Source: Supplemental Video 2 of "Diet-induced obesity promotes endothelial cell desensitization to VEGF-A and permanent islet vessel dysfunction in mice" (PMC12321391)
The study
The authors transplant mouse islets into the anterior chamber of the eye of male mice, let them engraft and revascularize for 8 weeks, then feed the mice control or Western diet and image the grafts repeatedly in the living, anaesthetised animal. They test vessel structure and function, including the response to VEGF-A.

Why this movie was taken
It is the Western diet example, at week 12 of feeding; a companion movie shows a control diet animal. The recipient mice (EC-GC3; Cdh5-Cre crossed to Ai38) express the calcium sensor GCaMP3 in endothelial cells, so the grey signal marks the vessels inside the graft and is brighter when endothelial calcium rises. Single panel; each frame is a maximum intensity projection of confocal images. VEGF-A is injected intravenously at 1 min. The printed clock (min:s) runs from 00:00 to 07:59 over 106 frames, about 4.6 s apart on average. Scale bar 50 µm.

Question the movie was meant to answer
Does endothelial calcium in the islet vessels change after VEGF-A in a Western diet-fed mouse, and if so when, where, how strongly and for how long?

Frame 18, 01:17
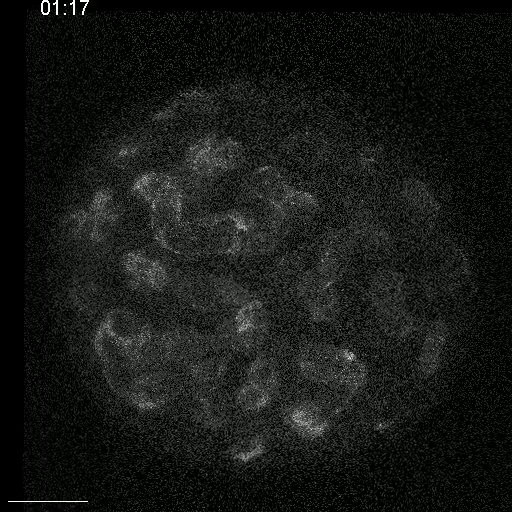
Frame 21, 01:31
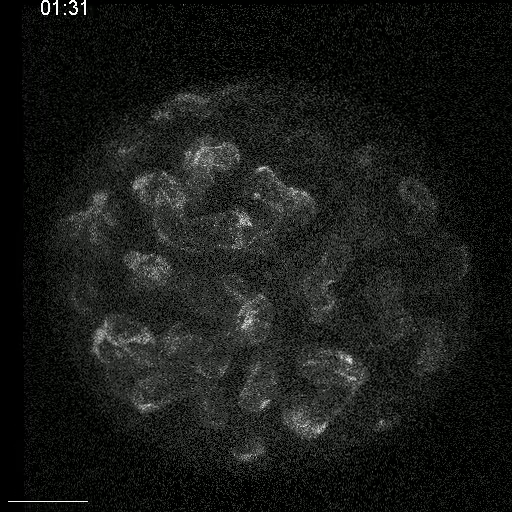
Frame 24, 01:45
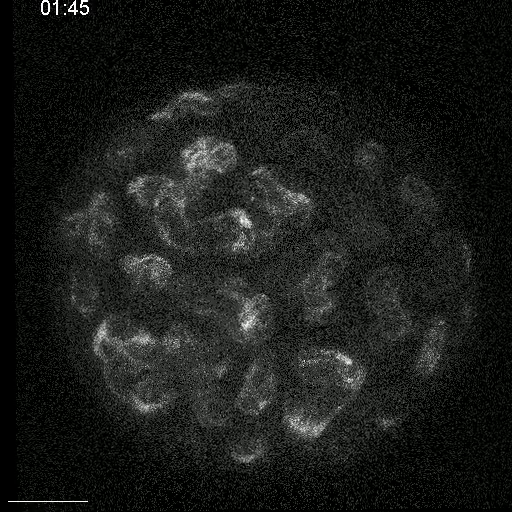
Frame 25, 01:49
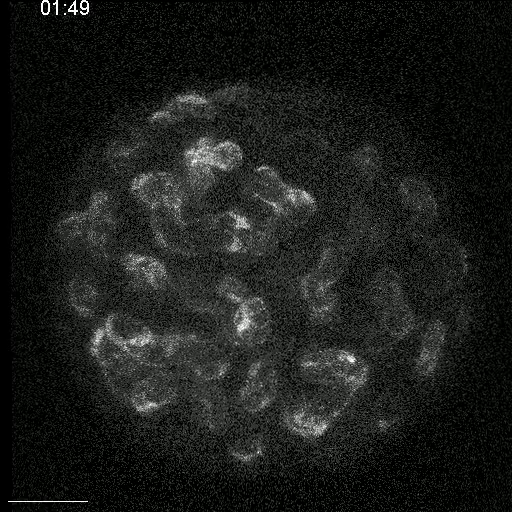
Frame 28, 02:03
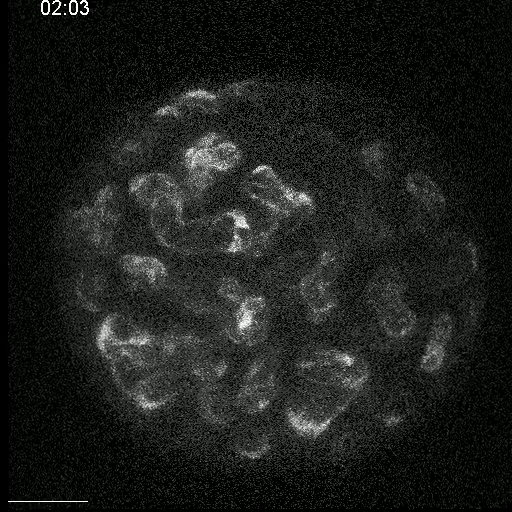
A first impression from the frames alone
Endothelial calcium starts almost together but ends vessel by vessel over about 3 min. Frames and notes: visible vessels begin to rise within about 15 s of VEGF-A, and most pass half-rise between 01:35 and 01:50. The fork's inner limb is half gone by about 03:25, the right oval is at rest by 04:29, the crescent is half gone at about 04:56 and the vessel below the centre at about 05:55. No front crosses the graft in either direction. A shared start fits ligand arriving in blood. The spread of endings is not explained by that and points to local control of duration: VEGFR2 level or internalisation, store-operated entry, pumping, or local flow that retains ligand. Cell-to-cell differences in how the signal ends could be a separate axis on which diet acts.

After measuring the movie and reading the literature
Vessels start nearly together but stop separately
After a growth-factor injection, 41 of 43 vessel patches in one islet graft switched on their calcium signal within 20 seconds of the typical time, but only 21 of 43 switched off that close together, and the control-diet graft varied just as much for its longer responses.

The cause of the spread cannot be tested here: no cell outlines, flow per vessel, receptor stain, repeat dose or second animal. What can be seen is timing.

When VEGF-A reaches a vascularised islet graft through the blood, 41 of 43 vessel patches pass half-rise within 20 s of the median. Only 21 of 43 pass half-decay that close together, and 29 of 43 differ from the common end by more than three times their own error. Ends have a standard deviation of 35 s where a shared time course plus noise would give 7 s. Drift, bleaching, display saturation and repeated frames do not account for it.

The claim must be narrowed. Three minutes is the full range; only 2 of 43 patches end more than a minute from the median. The right oval is still at 38% of its peak at 4:29, when the reader had it at rest. Starts also differ, in 19 of 43 patches, and relative to the injection they vary more than ends.

There is no front. Of 49 close pairs, 22 end at distinct times, among them the two fork limbs 28 µm apart, which differ by a minute; 27 do not. Patches under 16 µm apart resemble each other here, on 12 pairs, but the control graft shows similarity out to 38 µm. So local control is supported and a single-cell unit is not settled. Local flow remains possible: mean flow changes after VEGF-A, but was not measured in this animal.

The suggestion that diet acts through this spread is not supported. Relative spread of duration is no different in the control graft (Levene p 0.40). The paper calls control segments relatively uniform, yet its Figure 2D shows them ending at different times.

The paper already reports the main point: no signalling delay and diverse responses including shorter duration, citing this video. Cell-to-cell differences in latency and duration after one agonist are known from arteries. New are the numbers and the control comparison.

One pattern is unreported. In the control graft early starters end late (rho -0.77, 77 patches); in the Western graft start and end are unrelated (0.05, 43 patches). Separate pixels, removal of clipped patches and matched amplitude leave it standing, as does matching noise and start range. But it is one graft against one, and sensor saturation is untested. Timing every segment in the paper's 8 control and 12 Western diet animals would settle it.

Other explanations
1. Focus or drift: about 4%. Frames are projections of a 140 µm stack; named vessels return to baseline. Depth motion is not measured.

2. Noise or half-decay definition: under 2%. SD 35 s against 7 s; stable over thresholds.

3. Sensor or display saturation: about 5% here. Clipping is at most 1.8%, and amplitude does not predict ends (rho 0.18, p 0.22). Against me: ends do correlate with fold change (rho 0.36, p 0.01) and weakly with clipping (0.33, p 0.03). Saturation of the sensor itself cannot be tested.

4. Local flow or retained ligand: about 30%. Figure 3C shows mean red-cell velocity falling after VEGF-A and recovering over 10 min. Against: 22 of 49 close pairs differ. Neighbours on different branches can differ in flow, so this stays open.

5. Diet creates the spread: under 15%. Control has the same relative spread.

6. Late events are simply more spread: partly true, since relative latency CV is no larger for ends. But starts do not predict ends here (rho 0.05).

7. Overlapping vessels mixed by the projection: about 5%, untested.

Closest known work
Nearest: PMC12321391 (source, opened) states and plots the main point. Left as new: the measurements and the equal relative spread in the control movie.

Nearest elsewhere: PMC4836367 (opened): in intact arteries the Ca2+ rise after acetylcholine 'differed significantly in time of occurrence (latency) and duration' from cell to cell, with clusters of similar sensitivity arising from heterogeneous receptor expression. Same: cell-level latency and duration differ after one agonist. Differs: artery, acetylcholine, ex vivo, no diet.

PMC7538703 (opened): obesity changes clustering and network organisation of endothelial Ca2+ responses in rat arteries. Differs: passages read do not concern time of ending, nor VEGF.

PMC12621180 (opened): heterogeneous venous responses to acetylcholine and bradykinin; event duration measured. No VEGF or diet.

PMC13320711 (opened): skin capillaries in living mice; which cells are active is conserved over days, event duration per cell is not. Spontaneous, no bolus.

PMC4467193 (opened): VEGF-A dose changes the shape of the Ca2+ rise in culture.

PMC6374405 (opened) and PMC4720519 (abstract only): VEGF-dependent oscillations in zebrafish.

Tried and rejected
A travelling front: R2 0.05-0.08. Larger spread of duration in Western diet: no (Levene p 0.40). Ends set by baseline brightness, distance from centre or noise level: no correlation in the Western graft. A firm cell-sized unit: not established; the control graft is similar out to 38 µm. The control movie as a uniform negative control: it is not one. Merging patches into 8-12 regions keeps the spread (SD 23-25 s) and the control coupling. A check failed on syntax and was rerun as a check.

